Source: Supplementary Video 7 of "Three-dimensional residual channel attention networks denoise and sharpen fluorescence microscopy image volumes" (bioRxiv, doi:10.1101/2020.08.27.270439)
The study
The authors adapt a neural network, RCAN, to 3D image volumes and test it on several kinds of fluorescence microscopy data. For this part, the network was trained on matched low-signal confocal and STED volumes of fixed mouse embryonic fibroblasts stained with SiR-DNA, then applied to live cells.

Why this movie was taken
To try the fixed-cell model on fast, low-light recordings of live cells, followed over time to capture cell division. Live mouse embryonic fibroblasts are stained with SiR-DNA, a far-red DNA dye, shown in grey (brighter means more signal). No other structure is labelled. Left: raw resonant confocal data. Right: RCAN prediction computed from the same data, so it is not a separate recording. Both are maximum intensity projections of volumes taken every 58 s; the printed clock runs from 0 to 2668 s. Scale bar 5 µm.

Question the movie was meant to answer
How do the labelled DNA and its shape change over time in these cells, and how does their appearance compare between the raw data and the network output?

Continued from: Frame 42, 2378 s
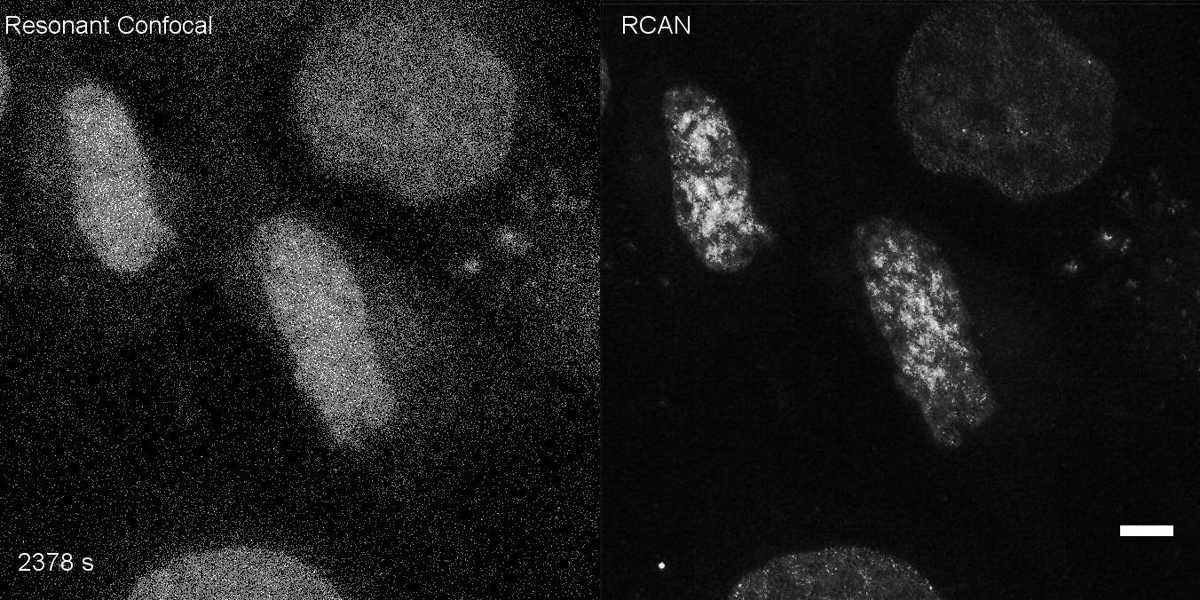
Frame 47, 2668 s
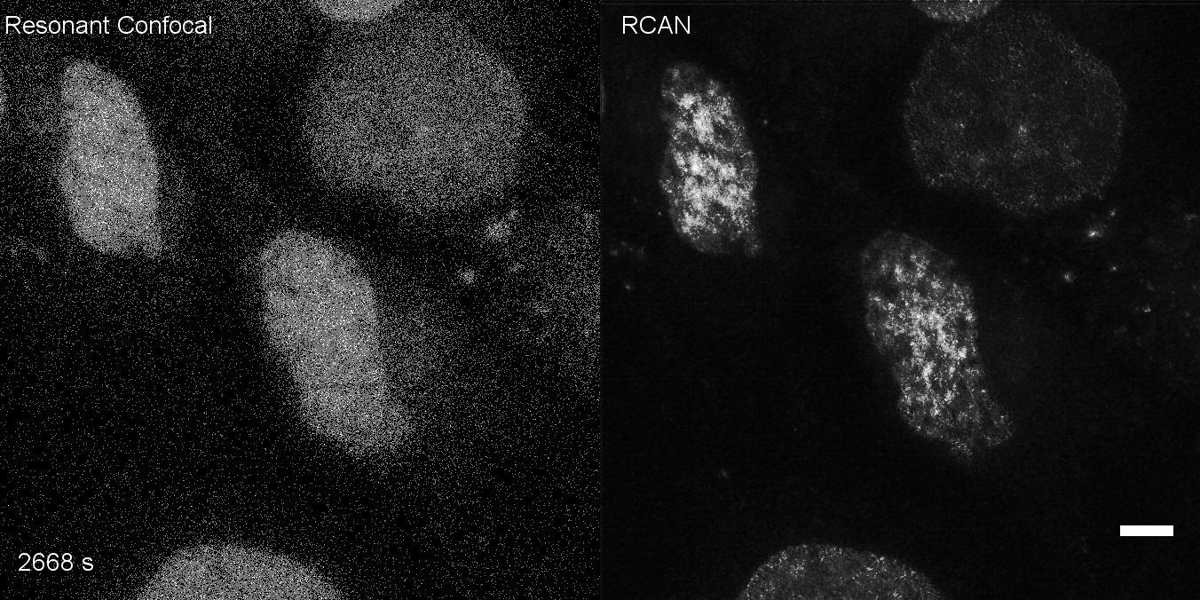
The daughter cells are probably in late telophase, still turning their chromatin into interphase nuclei some 25 minutes after the sisters first came visibly apart. Both nuclei widen without clearly lengthening: the one farther from the interphase neighbour goes from about 7.5 to 8.5 µm across, its sister from about 8 to 9 µm, both in the raw data and mostly by 2494 s. Nuclear import and chromatin loosening would swell them this way, though cell flattening could add to it. Small dark pockets in the sister nucleus may be chromatin-free spaces or reforming nucleoli. Clumps stay bright in the RCAN prediction and recur from frame to frame, so unpacking is incomplete.

The daughters' separation slows, from about 24 to 26 µm in nearly five minutes, as if they were settling after the earlier slide. With the cytoplasm already divided, they may still share a thin bridge that this dye would not reveal. The pointed stub folds down along its nucleus and persists as a small corner, while the sister's far end grows a lobe.

The interphase neighbour rounds up its notch. In the raw data both daughters and the neighbour dim by a few percent over this interval, so that small fading cannot be read as further unpacking. Since mid-anaphase, though, the daughter nearer the neighbour has dimmed by more than a quarter while the neighbour has lost only a few percent, so most of that larger drop fits loosening chromatin.

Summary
Dividing cells compact their DNA so that the spindle can move it without tangling, then unpack it so that genes can be used again. SiR-DNA follows this in one fibroblast beside an interphase neighbour. From 0 to about 800 s, the mitotic cell keeps its chromosomes in a bent, restless mass with flexible arms, fitting prometaphase. It gathers them into its tightest plate at about 930 s, which then broadens and turns. Two sister sets are first distinct at 1160 s, already 7 to 8 µm apart, so separation may have begun before 1102 s, hidden in the projection; checkpoint satisfaction and separase are the likely trigger. The sets move to about 14 µm apart by 1334 s and 16 µm by 1624 s, slowing while trailing arms retract. Faint cytoplasmic dye shows a cleavage furrow starting by 1334 s and closing to a dark gap by 1566 s. From about 1740 s, the daughters broaden their chromatin into smoother young nuclei, probably through decondensation and nuclear import. After holding at 17 to 18 µm, they slide to about 26 µm apart by 2668 s and remain brighter than the neighbour. Spindle, envelope and contractile ring are unlabelled, so their roles are inferred.

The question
The movie answers the question partly. It clearly shows DNA passing from an irregular mass (0 s) to a compact plate (928 s), separated sister sets (1160–1334 s) and enlarging daughter nuclei (2204–2668 s), all in the raw data. The RCAN prediction suppresses noise and sharpens arms, the trailing tail at 1334 s, nuclear edges and the faint cell outline. It also renders clumps with dim margins at 2204 and 2668 s, where the raw nuclei look much more even. The clumps are not simply invented from noise: the smoothed raw pattern of one frame usually matches the prediction of the next, independently recorded frame. Their contrast and finest grain cannot be judged without a STED recording of the same live cell. RCAN brightness seems to be rescaled in every frame, so the neighbour's fading there is not real bleaching; its raw signal falls only from about 84 to 72. One division cannot establish typical timing, and mitotic entry and final abscission are not shown.

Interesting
1. One long chromosome arm protrudes from about 406 to 1102 s, and trailing strands part last, by 1334 s. A stub remains on one daughter until the end. Long arms on near-terminal centromeres could explain this, although one continuous identity is unproven. SiR-DNA with imaging light could also contribute: in human cells it entangles arms into severe bridges and slows spindle elongation to below about 0.5 µm/min (PMC10509460). These sets part at roughly 3 and then 1.7 µm/min, which argues against severe entanglement. Confidence is moderate. Comparing histone-labelled divisions with and without the dye and its excitation light, with labelled centromeres, would test it.

2. The daughters separate again after the furrow has closed, from about 17 µm at 1972 s to 26 µm at 2668 s, sliding largely along their nuclear lengths and fastest around 2204–2320 s. The motion is clear; crawling or respreading as its cause is a guess, though other cultured cells respread along retraction fibres (PMC7614879) and cytoplasmic tails resembling these appear here during anaphase. Imaging membrane and tubulin, with weakened adhesion after furrowing, would help distinguish crawling from midzone pushing.

3. Small SiR-DNA spots lie outside the nuclei near the interphase neighbour, one faint patch at 0 s and several later, the brighter ones also in the raw data. The brightest persist for many minutes, and many lie in a patch of dim, granular cytoplasm that becomes visible there. Lysosomal dye fits this a little better than DNA debris or micronuclei, but confidence in identity is low, and drift may bring spots into view. Lysosome and lamin markers plus a second DNA label would separate these options.

